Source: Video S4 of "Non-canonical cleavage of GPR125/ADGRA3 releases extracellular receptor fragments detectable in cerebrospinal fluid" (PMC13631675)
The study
The authors examine how the adhesion receptor GPR125 is processed, and where its N-terminal and C-terminal parts are found in cultured cells.

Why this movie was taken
Live HEK293T cells were transiently transfected with human GPR125 carrying an N-terminal FLAG tag and an α-bungarotoxin binding site in extracellular loop 2. Unpermeabilised cells were stained on ice, so label starts on receptor at the cell surface. One channel is shown, in cyan: probably α-bungarotoxin-Alexa 488, marking the C-terminal, membrane-spanning part (if Video S5, anti-FLAG with Alexa 568, marking the N-terminal part). Hoechst was added but nuclei are not shown in this channel. The first images were taken at room temperature, then the chamber was set to 37°C. Spinning-disk confocal, 63x; this is one of the movies at lower acquisition speed. No clock is printed; frame interval is not stated. The scale bar is unlabelled (10 µm in the related figure).

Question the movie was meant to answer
Where is the surface-labelled receptor part found over time after warming, and does its distribution change?

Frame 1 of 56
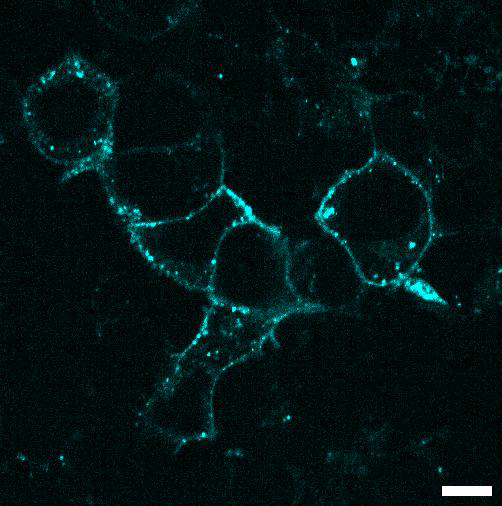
GPR125 is an adhesion receptor with a large extracellular N-terminal region joined, through a GAIN domain, to a seven-helix membrane-spanning part. In many adhesion receptors the GAIN domain cuts itself, leaving two fragments that can stay bound or separate; for GPR125 this cut was still unproven in earlier work (PMC12059339). Here HEK293T cells carry receptor tagged on both parts. A companion movie of the same field shows the FLAG label, so this channel should be α-bungarotoxin on the membrane-spanning part. Added on ice to intact cells, the probe should reach only surface receptor, and cold largely blocks endocytosis. Warming lets membrane traffic resume, so the test is whether this pool stays at the surface, enters endosomes or is lost.

At the start, most labelled receptor lies in the plasma membrane: it outlines the expressing cells, while the nuclei stay dark. Contacts between cells and a tapered protrusion of the large rounded cell are brightest, perhaps through apposed or folded membrane as much as receptor enrichment. Expression varies between neighbours, as expected from transient transfection. Some label is already punctate: several spots lie in the elongated cell's cytoplasm, and in the large rounded cell some line the inner side of the lower edge and one sits well clear of the outline. Endocytosis during room-temperature handling could explain them, so later puncta must exceed this baseline; the isolated spot has no FLAG signal and could be clumped probe.

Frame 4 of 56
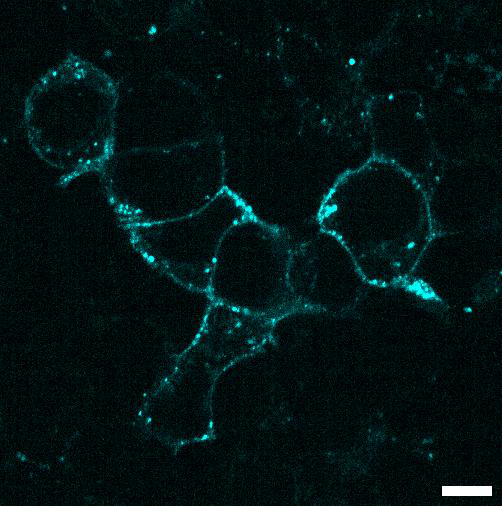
Most labelled receptor remains in the plasma membrane, and every expressing cell keeps its outline, so there is no wholesale uptake. Beads along the lower edge of the large rounded cell keep about the same strength, so the surface pool is not clearly clustering yet. The clearest change is in that cell's tapered, receptor-rich protrusion, which loses its tip and shortens by roughly 14%. It is probably retracting, although a small focus shift could trim the tip, because faint neighbouring outlines appear and vanish.

Inside the elongated cell, puncta rearrange from frame to frame: a pair in mid-cytoplasm disappears, and others appear near one edge. A spot also brightens just inside the edge of the triangular cell, beside a cell contact, by frames 3 to 4. Such mobility favours vesicles, probably early endosomes, over fixed clumps of probe for at least some puncta. By contrast, the isolated punctum in the large rounded cell stays in place, so the puncta may not all be the same structure. None is seen pinching from the membrane, and vesicles leaving or entering the optical section would look similar.

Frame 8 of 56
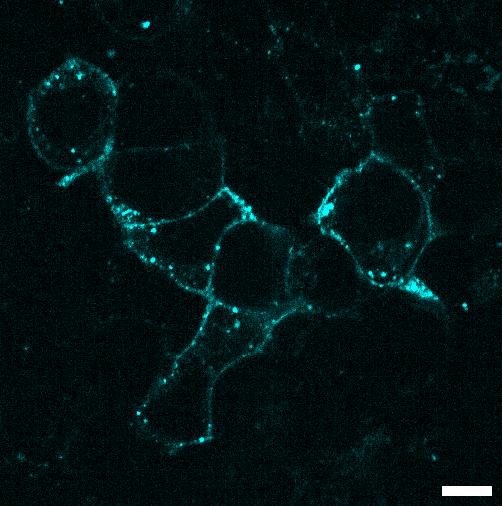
Labelled receptor turns over through puncta near the membrane, without a clear net rise inside the cells. Along the lower edge of the large rounded cell, one punctum is present at frame 6, none at frame 7, and three at frame 8 just inside a thinner, still visible membrane outline. They are therefore mobile or crossing the optical section. Similar spots lay there at the start.

A longer-lived candidate appears in the rounded cell at the end of the row. At frame 5 a bright punctum lies between its nucleus and lower membrane, and it stays clear of the outline through frame 8. The FLAG channel of the same field shows the N-terminal part in the same spot, which fits an endosome carrying both parts better than loose probe.

In the triangular cell, a spot sits just off the upper contact, while the earlier one beside the other contact persists. In the elongated cell, many small cytoplasmic puncta give way to a few distinct ones. Early endosome fusion could do this, but no merger is seen and vesicles may have left focus. Bright contacts and the protrusion persist, so a large surface pool remains.

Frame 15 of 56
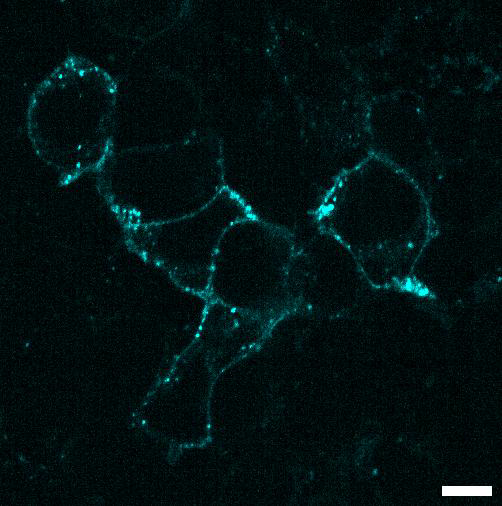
Labelled receptor keeps moving through puncta, but it does not build up inside the cells, and the plasma membrane remains its main location. In the large rounded cell, the puncta inside the lower edge are gone by frame 10, leaving a plain outline with one spot near the protrusion's base. In the triangular cell, the spot below the upper contact is lost, another appears deeper inside for about one frame, and the spot beside the other contact ends up indistinguishable from it. In the cell above, a bright punctum lies inside the side contact at frames 13 and 14 and is then lost. Endosomes leaving the optical section could explain this, as could recycling, but no fusion with the membrane is resolved.

Other puncta last longer. In the end cell of the row, the punctum carrying both labels drifts away from the lower membrane to the nuclear edge, about 2 to 3 µm if the bar is 10 µm, as an endosome moving inward would. The large rounded cell's isolated spot, which lacks FLAG, stays in place, as does one beneath the elongated cell's upper contact; these may be tethered vesicles or fixed clumps. The protrusion shortens further while staying bright.

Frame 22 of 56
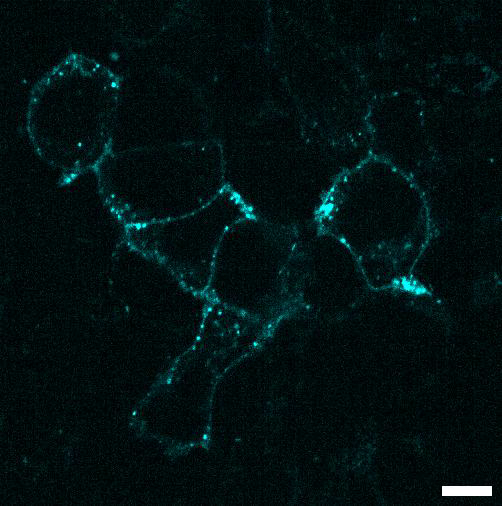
Labelled receptor regathers in puncta in the elongated cell. From about frame 19 its cytoplasm beneath the upper contact gains a group of puncta, about twice the few present before, and the group persists while individual spots shift. These are probably early endosomes. Their number only returns to about its level at the start, however, so they show traffic, or vesicles drifting into the optical section, more than net uptake.

In the cell above the triangular one, a bright punctum sits at its side contact at frame 16, slightly farther inward over the next three frames, and is then gone. A similar spot was already inside at frames 13 and 14, so it may be one vesicle moving to and from the contact rather than one leaving the membrane.

Beside the triangular cell's corner, the open cluster of receptor clumps in the cell above shrinks toward the contact from about frame 18, while the triangular cell's own edge changes from beads to a broader granular band, probably as the membrane folds or tilts. The large rounded cell's isolated punctum fades away. In the end cell, the α-bungarotoxin spot near the nucleus is faint from frame 16 and returns at frame 22, while FLAG remains visible there throughout.

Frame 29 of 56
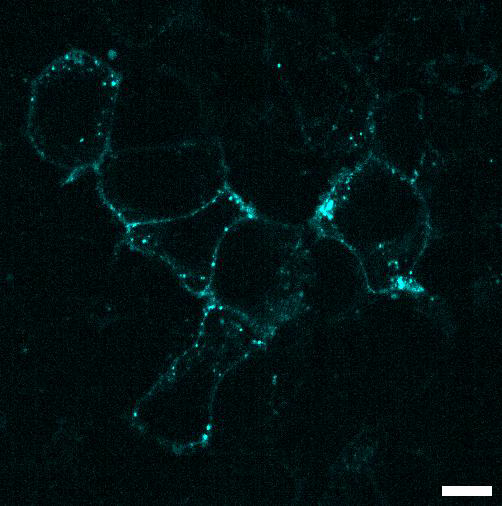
Labelled receptor gathers in new puncta in two cells, which supports local uptake better than the earlier flicker. In the triangular cell, puncta appear just inside the corner from about frame 25 and remain, with others later near its lower edge; meanwhile the clumps flanking that corner shrink to a plainer outline. Receptor clusters may have been taken up there, though membrane refolding could also clear them.

In the large rounded cell, the protrusion has shortened into a compact lower patch, to about 60% of its starting length, and a second bright patch lies on the opposite edge. Beside that upper patch, puncta spread inward toward the nucleus, where the FLAG channel also shows many spots. Above the lower patch, a faint haze gains distinct spots that persist as they rearrange. These are probably early endosomes, though no scission or fusion is resolved.

In the end cell of the row, the punctum with both labels stays at the nuclear edge. The elongated cell's group thins by the end, so accumulation there is not steady; endosomes may have left the optical section. Bright patches and outlines persist, though free edges are clearly dimmer than at the start.

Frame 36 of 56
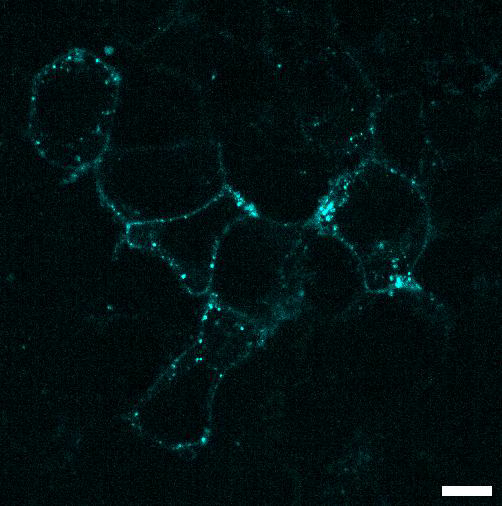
Labelled receptor is being redistributed from smooth membrane into discrete clusters and vesicles. In the large rounded cell, the upper patch, nearly solid before, breaks into separate spots on its nuclear side. Many carry FLAG as well, which fits endosomes holding both receptor parts, while a hazy band outside them carries mainly α-bungarotoxin and is probably the membrane. Above the lower patch, puncta persist in the cytoplasm as they rearrange. One compact punctum without FLAG appears under that patch and edges away from the cell, so it may be shed material or free probe, or may belong to the unlabelled neighbour.

In the end cell of the row, a few bright beads lie on the lower-left outline, and its own protrusion dims. These beads touch the membrane and so are weaker evidence of uptake than the punctum near the nucleus, which weakens but still carries both labels.

The triangular cell goes the other way: puncta persist inside its corner until about frame 33, then are lost, with one spot left at the edge. They may have recycled, moved on or left the optical section. Outlines persist, so some receptor is still at the surface.

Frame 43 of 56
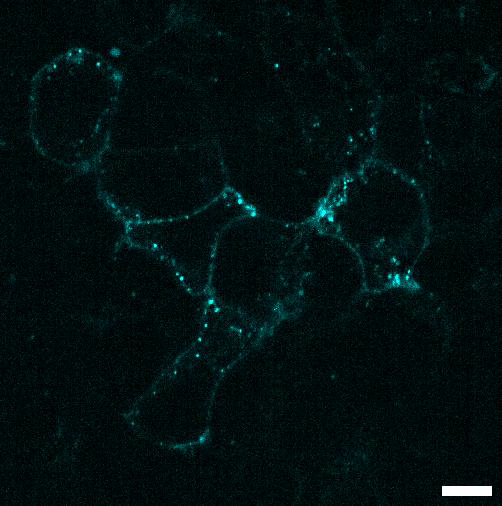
Receptor in the large rounded cell keeps sorting into two layers. The upper patch opens into two strands around a darker gap, and its bright core shrinks. The outer strand carries α-bungarotoxin with little FLAG and continues the cell outline, so it is probably the plasma membrane. The inner beaded strand carries both labels and lies against the nucleus, so it is more probably a row of endosomes than a second membrane sheet, though folded membrane cannot be excluded. Above the lower patch, several puncta persist as they rearrange.

In the elongated cell, a few mid-cytoplasmic puncta regroup, and a short line ends the interval beside them. It could be a tubular endosome, which in other cells can sort receptor for recycling, or a vesicle moving during the exposure.

In the end cell of the row, the beads on the lower-left outline fade late and its protrusion shrinks to a stub. The punctum at its nuclear edge is bright again for most of the interval and dims at the end. The compact spot that had edged out under the lower patch is gone by frame 42. Several outlines dim slightly, which bleaching or focus could explain over so short an interval.

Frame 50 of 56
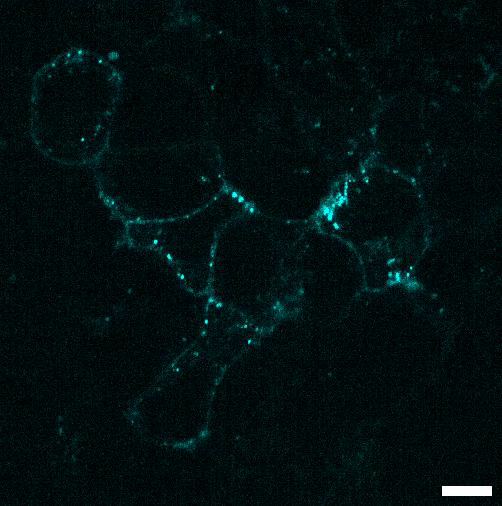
Surface-labelled receptor is held in several puncta that stay clear of the membrane for successive frames, which supports uptake better than the early short-lived spots. In the large rounded cell, a bright punctum stands apart from the upper patch from frame 44 to 49, with FLAG in it, then lies against the patch again; it never travels far. In the end cell of the row, the punctum at the nuclear edge is visible throughout, as it has been through most of the movie, still with FLAG. The cell above the triangular one gains a spot near its contact at frame 44 that holds its place. All three are probably endosomes, but no scission is resolved, and arrival from another plane remains possible.

The upper patch's two strands do not keep separating: the gap largely fills as the outer, membrane-like strand becomes hazy and the inner one gathers receptor into larger clusters carrying both labels. The darker gap was therefore transient. At the short contact beside the triangular cell, receptor ends as a row of distinct beads, fitting clustering or membrane folding. Outlines persist, so uptake is still partial.

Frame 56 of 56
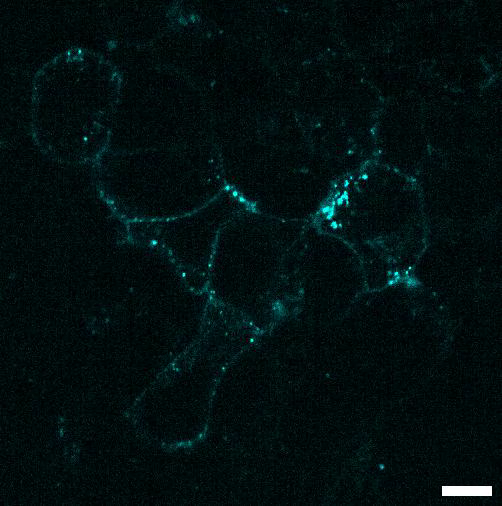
By the last frame, labelled receptor still outlines the cells, but much of the brightest signal has become clusters beside the membrane, and a small pool is probably in endosomes. The best single candidate, in the end cell of the row, barely moves and keeps both labels. In the cell above the triangular one, a new punctum appears at frame 52 farther from the triangular cell's contact, brightens and is lost by the end. The earlier spot is still visible beside the contact at that moment, so this is a second vesicle and not the first one transported inward.

In the large rounded cell, receptor on the nuclear side of the upper patch gathers into coarser clumps, and the spot just inside now forms a larger, separate cluster, consistent with clustering or vesicle fusion.

The elongated cell loses the beads along its side and gains a faint haze there, more likely tilting membrane than uptake. Free outlines are much dimmer than at the start, while two contacts between expressing cells have kept most of their label. Uniform bleaching cannot explain that difference; membrane tilt, receptor loss or uptake could. Uptake is therefore probable but limited.

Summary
GPR125 labelled at the cell surface in the cold can be taken up once warming restores membrane traffic; the exact warming frame is not marked. At frame 1, receptor outlines the expressing HEK293T cells, with beads and several inner puncta already present. In the large rounded cell, puncta flicker inside the lower edge and are gone by frame 10. In the rounded cell at the end of the row, one punctum appears at frame 5, drifts to the nuclear edge and remains to frame 56, although its α-bungarotoxin signal is faint in frames 16–21. Elsewhere puncta come and go: the elongated cell has no more by about frame 22 than at the start.

The large rounded cell changes most. Its receptor-rich protrusion shortens into a compact patch by frame 29, from about 12 to 7 µm if the bar is 10 µm. Its upper patch sorts into an outer membrane-like strand and an inner row of spots by frame 43; the inner spots become coarse clusters by frame 56. Outlines persist but dim, free edges by about 60–80%.

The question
The movie answers partly. Labelled receptor starts in the plasma membrane and some remains there at frame 56, so its distribution changes without wholesale uptake. A small pool is probably in endosomes. The best evidence is the long-lived punctum in the end cell, and the spots between membrane and nucleus in the large rounded cell (frames 29–56). Both carry FLAG in a companion movie of the same field, so those vesicles probably hold both receptor parts to the end. Of all α-bungarotoxin puncta, including membrane beads, 58% had FLAG early and 77% late (about 8% by chance), so separation does not visibly grow at these puncta; only about 27% of FLAG puncta had α-bungarotoxin throughout, though the labels differ in brightness. Uptake fits earlier work reporting constitutive, clathrin-mediated, β-arrestin-independent internalisation (PMC12059339). No scission is resolved, some puncta predate the series, and without a clock or endosome marker the movie gives no rate.

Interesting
1. Two contacts of the triangular cell with expressing neighbours lose only 15–22% of their label, against 60–80% at free edges. Uniform bleaching cannot do this. Adhesion could hold receptor there, or membrane tilt could dim the free edges. The short contact is different: it also dims by more than half as it becomes a row of beads (frames 43–56). A specific adhesive cause is a guess. Normalise to a membrane dye, mix expressing with non-expressing cells, and measure FRAP.

2. In the large rounded cell, the outer strand of the upper patch carries α-bungarotoxin with little FLAG, while the inner clusters carry both. Receptor with both parts may enter there, leaving membrane-spanning part without its N-terminal part at the surface; clustering by the FLAG antibody could look the same. Confidence is low to moderate. Test with swapped fluorophores, monovalent FLAG label, Rab5 and Rab11 markers, a dynamin inhibitor and z-stacks.

3. The protrusion shortens (frames 1–29), with puncta nearby. Retraction may concentrate membrane and promote uptake. The shortening is fairly secure, the link to uptake speculative. Image actin and a membrane marker, with and without receptor.

4. In the Hoechst channel, the end cell's chromatin becomes coarser while its neighbours' changes little. It may be entering mitosis or be stressed, so its long-lived vesicle may not represent the other cells.

